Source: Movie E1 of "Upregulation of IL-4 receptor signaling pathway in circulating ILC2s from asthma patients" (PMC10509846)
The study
The authors sort ILC2s (CD45+ Lineage− CRTH2+ CD127+ CD161+) from the blood of asthma patients and healthy subjects, and compare their cytokine secretion and gene expression.

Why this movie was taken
It is the representative high-magnification example of live-cell imaging of secretion activity, using ILC2 from an asthma patient, stimulated with IL-2 + IL-33 + TSLP. It shows one well of a nanoliter-well chip (cubic wells, 80 µm per side). Capture antibodies coat the well bottom; secreted cytokine bound there is sandwiched by fluorescent detection antibodies from the medium and excited by total internal reflection, so fluorescence reports cytokine captured on the bottom, not a label in the cell. Layout: top left, transmitted light (diascopic); top right, green; bottom left, magenta; bottom right, merge. Green and magenta should be IL-5 and IL-13, but which is which is not stated. Printed clock: 0.0 to 48.7 hours. Scale bar length not given.

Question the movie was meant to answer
How does the ILC2 behave in the well under stimulation, and is IL-5 or IL-13 secretion detected, and if so when?

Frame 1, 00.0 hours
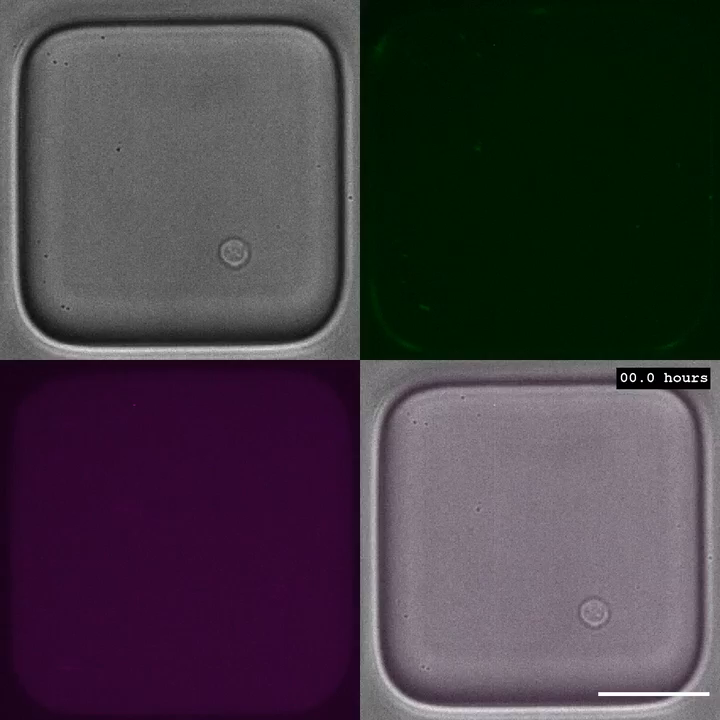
A single ILC2 from an asthma patient sits alone in its well, so any cytokine caught on the floor should be its own. ILC2s lack antigen receptors and instead read alarm signals from damaged or irritated epithelium. From other work, IL-33 acts through ST2 and MyD88 to NF-κB, while TSLP and IL-2 activate STAT5. Together with GATA3, these drive transcription of IL5 and IL13. IL-5 sustains eosinophils, and IL-13 promotes mucus production and airway hyperreactivity. Here the three stimuli stand in for that tissue signal, and the antibody-coated floor asks whether and when this cell releases either product. Because captured cytokine tends to stay bound, brightness reads roughly as accumulated output, and its rate of rise as secretion.

At 0.0 hours the cell is small, round and smooth-edged, about 7–8 µm across judged against the 80 µm well, with no visible protrusion or polarity. This fits a quiescent blood lymphocyte that has not begun to spread or crawl. Neither channel shows signal centred on it: one has an even haze across the well, probably unbound detection antibody, and the other only specks and edge glow unrelated to the cell. No secretion is detectable yet, as expected if cytokine must first be synthesised. This is the baseline for both channels.

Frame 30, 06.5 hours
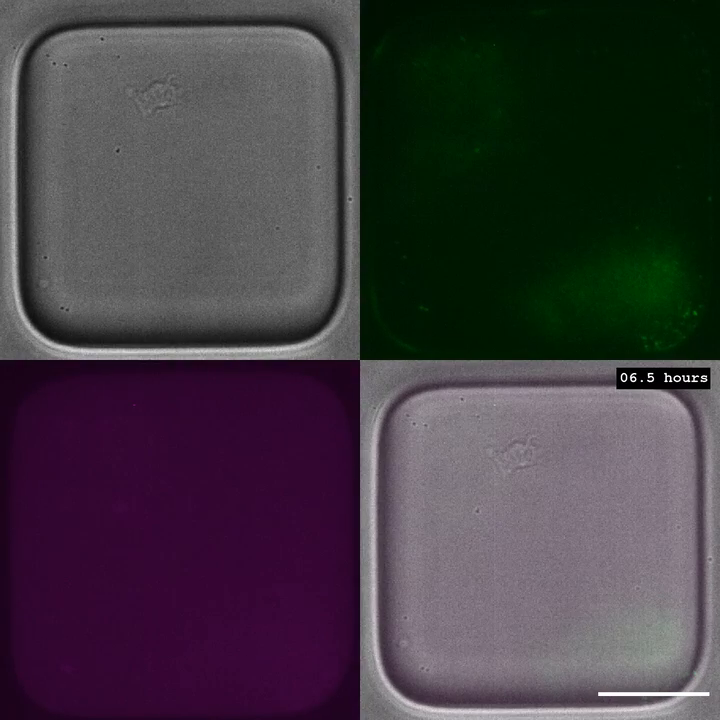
The ILC2 has become motile and has begun releasing cytokine, which is captured where the cell lingers. By 1.3 hours it is elongated and has moved about 30 µm across the well with no cytokine signal, so motility is visible before secretion. A faint patch of the first cytokine appears by 2.6 hours, as the cell nears one wall, and brightens by 3.9 hours while it is in the adjacent corner. This delay fits new synthesis, perhaps sped by already open IL5 and IL13 loci or stored mRNA.

The patch is broad and diffuse, as expected if soluble cytokine spreads before capture. It persists with little further gain after the cell leaves, confirming that the floor records past output. By 6.5 hours a fainter haze surrounds the cell's new position, so secretion probably continues. The bright dots left in the corner may be membrane fragments or vesicles.

The other channel rises very faintly in the same patch by 3.9 hours, and the rise stays after the cell leaves, so it is not the cell's own glow. The second cytokine may therefore be released from nearly the same time, but bleed-through from the first would look the same.

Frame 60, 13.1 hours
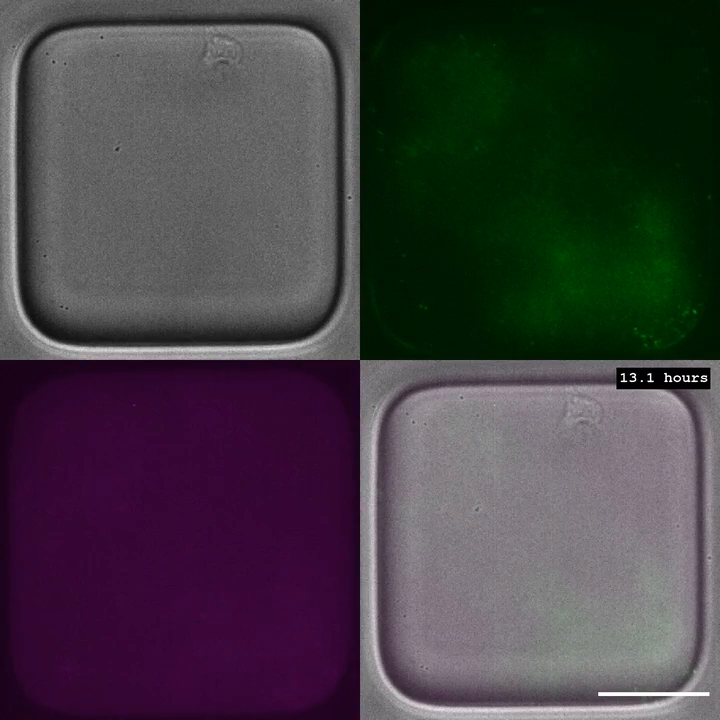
The ILC2 keeps secreting as it roams, but the output is uneven. The largest gain comes between 6.5 and 9.1 hours: the earlier deposit widens toward the well centre and up the adjacent wall, as the cell crosses the well and reaches another wall. From then to 13.1 hours that region changes little and the floor as a whole gains slowly, but small new deposits form next to the cell at 11.8 hours and again close to it at 13.1 hours. Release has probably slowed without stopping, although the cell lifting off the floor could also reduce capture.

The cell alternates between ruffled, compact shapes and an elongated one at 10.5 hours, and repeatedly changes direction. This suggests actomyosin-driven amoeboid searching, with no sustained heading. Sustained motility and continued deposition argue that the earlier signal was active secretion rather than leakage from a dying cell.

The second cytokine's signal stays faint but follows the first from place to place, including the small deposit beside the cell at 11.8 hours. This is expected for co-release, and equally for a small bleed-through.

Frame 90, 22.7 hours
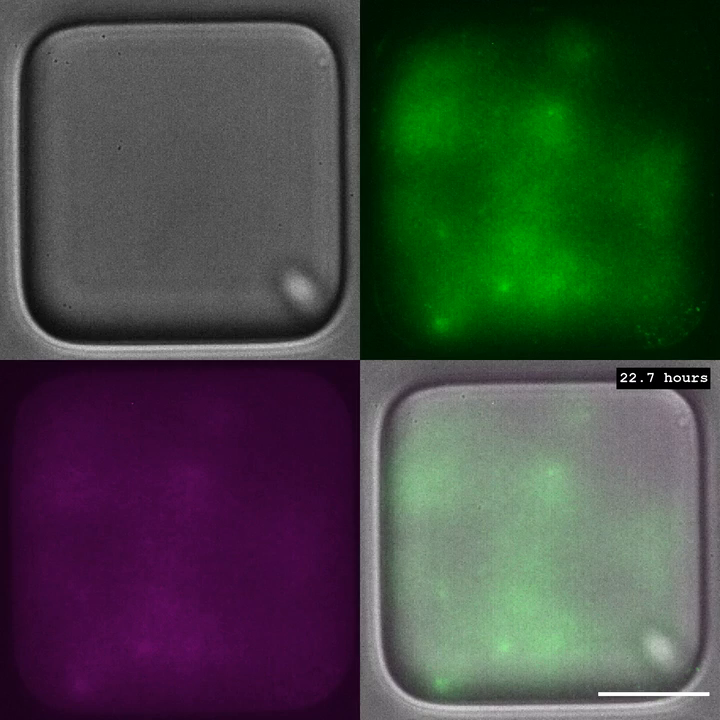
The ILC2 enters a much stronger secretory phase, and the second cytokine's signal becomes obvious. Between 13.1 and 14.4 hours, as the cell moves from one wall to the opposite corner, the first cytokine leaves new deposits near its starting point, through the well centre and beside another wall. The second brightens at the same places, and by 22.7 hours its pattern closely mirrors the first. Where the first is equally bright, the second is too, much as it was in the earlier hours, so the two rise together rather than the second switching on now. Shared GATA3- and STAT5-driven activation probably supports release of both, although spectral bleed-through would also give this match.

New deposits follow the cell to another wall by 17–18 hours, and more appear elsewhere by 22.7 hours, so output continues while it roams, fastest until about 17 hours and then more slowly. The compact foci may mark pauses or close floor contact, or patches of denser capture antibody. The floor's large further gain makes widespread capture saturation an unlikely cause of the earlier slowdown.

The cell rounds at 18.4 hours, then appears bright and defocused at 22.7 hours, probably raised off the floor. Its viability is unclear from this appearance alone.

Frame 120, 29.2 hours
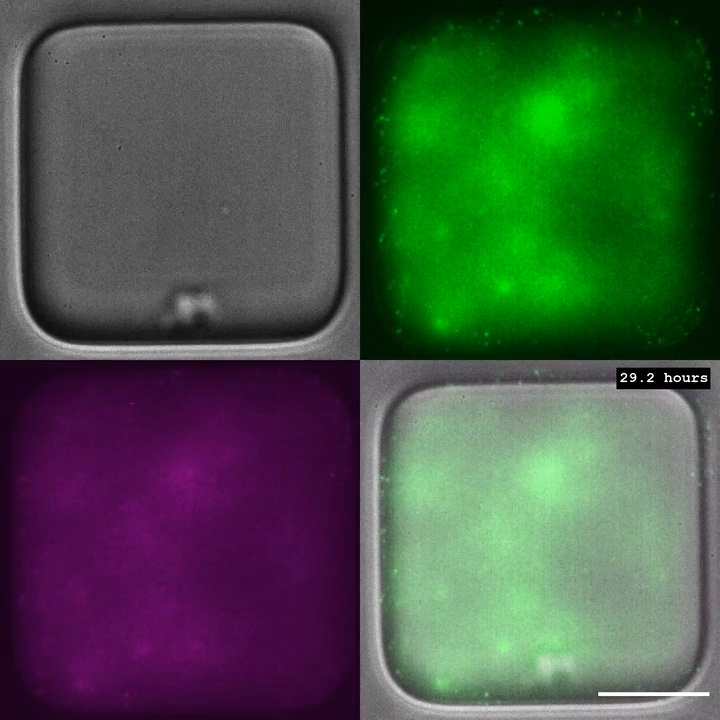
The ILC2 is alive and vigorously motile, and releases another burst of cytokine. This settles the doubt at 22.7 hours: by 24.0 hours the cell is back on the floor at the opposite corner, ruffled, then spreads and elongates, and at 26.6 hours it is compact with a trailing tail resembling a uropod.

The floor gains modestly until 25.3 hours, then sharply by 26.6 hours, most strongly at an existing focus away from the wall where the cell is then seen. It probably visited that focus in between and released a pulse there. The second cytokine rises at the same focus, which suggests co-release, though bleed-through remains possible.

Little is added from 26.6 to 29.2 hours. Release may have paused, but the cell is defocused at a wall by 27.9 hours and may be above the capture surface. Its two-lobed outline at 29.2 hours could be a contorted shape or early division. Dots along the walls may be membrane shed during climbing, or antibody aggregates.

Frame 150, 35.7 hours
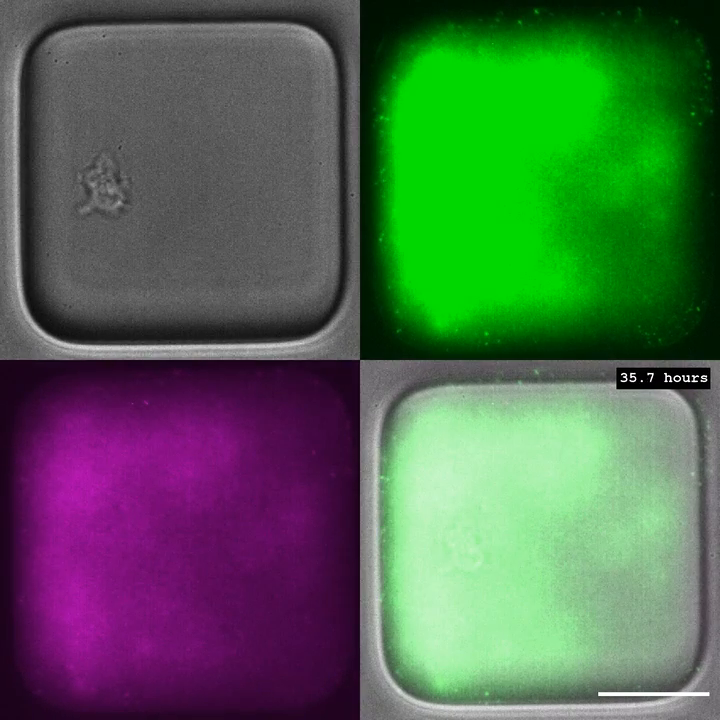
The ILC2 enters its strongest secretory phase so far, now concentrated on one side of the well. Release stays low until 30.5 hours. By 31.8 hours the existing focus has widened, although the cell is already at a neighbouring wall, so it probably passed through and secreted there. The second cytokine, still unclipped, then gains by similar steps until 34.4 hours, first at one end of that wall and then at the other, where the cell had been seen one view earlier. The floor thus records the cell's patrol up and down the wall, and the gain eases by 35.7 hours. The far side gains much less, as expected if antibodies capture most cytokine near its source.

The first cytokine's display is now clipped there, so its later rate cannot be judged. Where both can still be read, the second continues to track the first closely, which fits co-release but does not separate it from bleed-through.

The cell remains single, so the two-lobed outline was probably a contorted shape. It is ruffled, with several protrusions, and spans about 12–15 µm; spreading and probably activation-driven growth explain its larger footprint. Sustained IL-33 and STAT5 signalling may be amplifying cytokine synthesis.

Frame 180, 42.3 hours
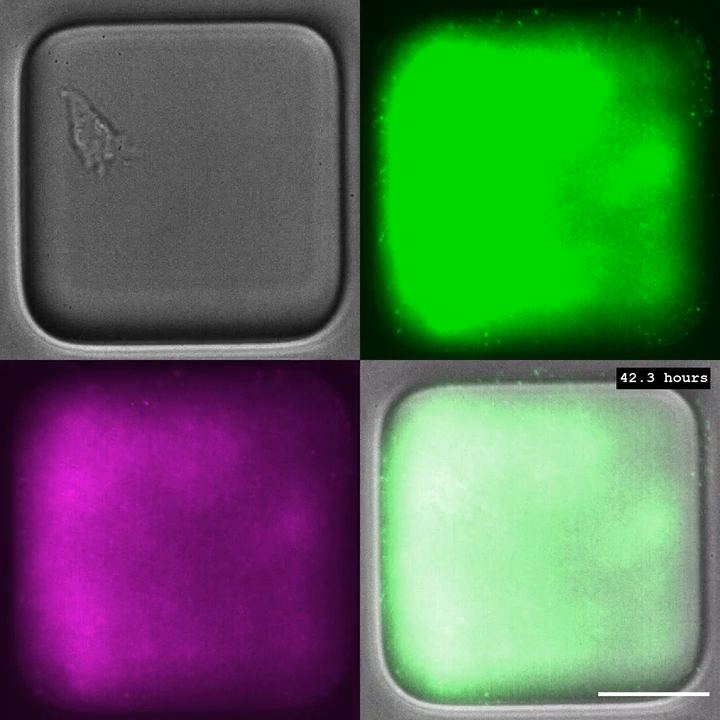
The ILC2 keeps secreting, slowly at first and then faster, while patrolling one wall and its nearby corner. The second cytokine gains little per view until 39.7 hours, then more than twice as much: broadly across the floor by 41.0 hours, and by 42.3 hours mostly along the patrolled wall. The first remains clipped there. Sustained stimulation probably maintains synthesis, with output varying over hours.

The first cytokine also rises in the old deposits on the far side, mainly between 39.7 and 41.0 hours, and the second rises weakly there too, although each view finds the cell on the patrolled side. An unseen visit is quite possible: activated mouse ILC2s in tissue move at about 4–6 µm per minute [PMC8415880], a speed that would cross the 80 µm well in roughly 20 minutes, and the views are about 80 minutes apart. Soluble cytokine could also diffuse across within about a minute, with uneven capture antibody then shaping where it shows.

The cell remains single and viable-looking, switching between compact, ruffled shapes and an elongated form over 20 µm long at 42.3 hours. Its tapered end and opposite fringe of fine protrusions suggest front–rear polarity, though its direction of travel is unclear.

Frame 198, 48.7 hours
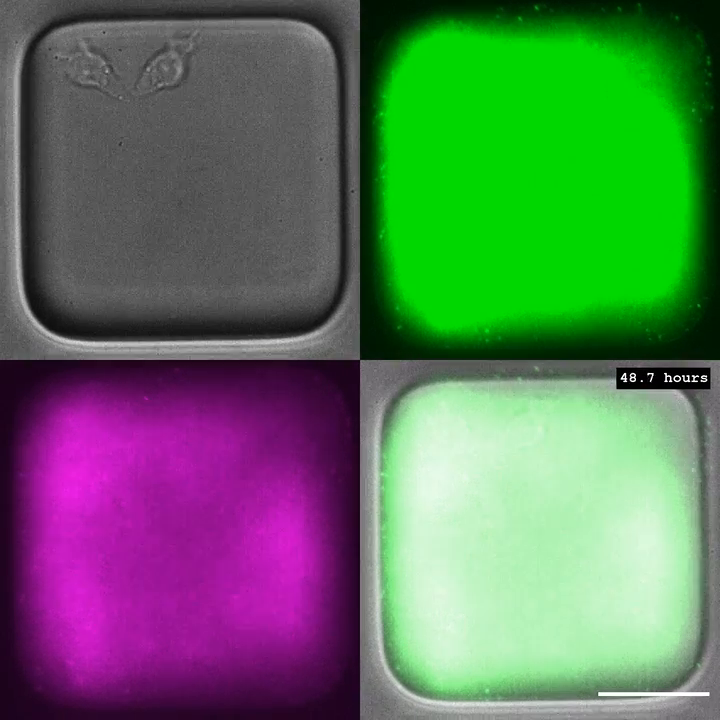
The activated ILC2 divides and cytokine deposition continues through division, so stimulation supports proliferation as well as secretion. At 43.6 hours it is round and about 13 µm across in mid-well, consistent with mitotic rounding. By 44.9 hours two smaller, polarised cells lie nearer the far wall, their tapered ends meeting at a thin neck that is probably a cytokinetic bridge; entry of another cell into the walled well is unlikely. IL-2 signalling through STAT5 probably drove growth and cell-cycle entry. The daughters are motile, reaching another wall by 48.7 hours, still with thin tails pointing toward each other.

Both cytokine signals jump at the far wall before 43.6 hours, so the mother probably secreted there before rounding. The second gains as much again by 44.9 hours, centred on one daughter and roughly twice as strong there as under its sister. The sisters may differ in output, or the mother may have left this deposit as she divided. By 48.7 hours further gains lie along the far side they left and around both cells' new positions, so release continues, though each daughter's share is unknown. The first is clipped over most of the floor.

Overall, the first cytokine is detected from about 2.6 hours and the second channel from about 3.9, with bleed-through unexcluded and their identities as IL-5 or IL-13 unassigned.

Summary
The alarm cytokines IL-33 and TSLP, with IL-2, switch a resting ILC2 into a motile, secreting and finally dividing cell. From other work, NF-κB and STAT5 signalling act with GATA3 to drive IL5 and IL13. The antibody-coated floor keeps a cumulative record of what the cell releases.

At 0.0 hours the cell is small and round with no detectable output. It crawls by 1.3 hours, the first cytokine appears by 2.6 hours, and the second channel rises very faintly in the same patch by 3.9. Accumulation is uneven: it rises until about 9 hours, slows to 13.1, is fast until about 17 and slower again to 22.7. Further steep gains occur at 25.3–26.6 hours and especially 30.5–34.4 hours, as the cell begins patrolling one side. Both deposits continue to grow, although the first is later clipped. The cell enlarges, rounds at 43.6 hours, and two smaller cells, joined by a thin neck, are present by 44.9. The second signal rises through division and further by 48.7 hours.

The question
The movie answers this partly. It shows behaviour clearly: the ILC2 roams, repeatedly changes shape, remains viable-looking and divides between 43.6 and 44.9 hours. Secretion of at least one cytokine is clear, first faint at 2.6 hours, obvious by 13.1 and strong by 29.2. The second signal is barely above background from 3.9 hours, easy to see from 14.4 and strong at 35.7–48.7. It matches the first in place and time throughout, as either co-release or bleed-through would. In the companion low-magnification movie, well floors equally bright for the first cytokine differ about two-fold in the second, so bleed-through alone is a poor explanation. Both IL-5 and IL-13 are therefore probably released, but the movie does not say which signal is which. Onset times are detection times, which depend on each antibody pair's sensitivity. One cell cannot show how asthma changes ILC2 secretion.

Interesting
Secretion appears pulsatile, with pauses and steep gains over hours. This could reflect transcriptional bursts or intermittent signalling. Confidence is moderate, because height above the floor, uneven coating and clipping affect the signal. Unclipped, calibrated imaging with an IL5 or IL13 transcription reporter would test it.

The second cytokine looks late, because it is obvious only from 14.4 hours, yet its faint rise from 3.9 hours keeps a nearly steady relation to the first. A real lag of half a day is therefore not supported; the second signal is simply weaker. In two-colour secretion imaging of mouse ILC2s, most cells began IL-5 and IL-13 release together or IL-13 first [PMC10482971]. Swapping fluorophores, single-colour controls and recombinant standards would separate co-release from bleed-through.

The cell secretes before, across and after division, so effector output and proliferation can share one lineage. Confidence in division is high, although cytokinesis itself falls between views. New deposit by 44.9 hours is centred on one daughter, which hints at unequal output, but the mother could have left it. Tracking many lineages with a nuclear marker, separating daughters into individual wells, and blocking STAT5 would test inheritance of secretory activity and the role of IL-2.

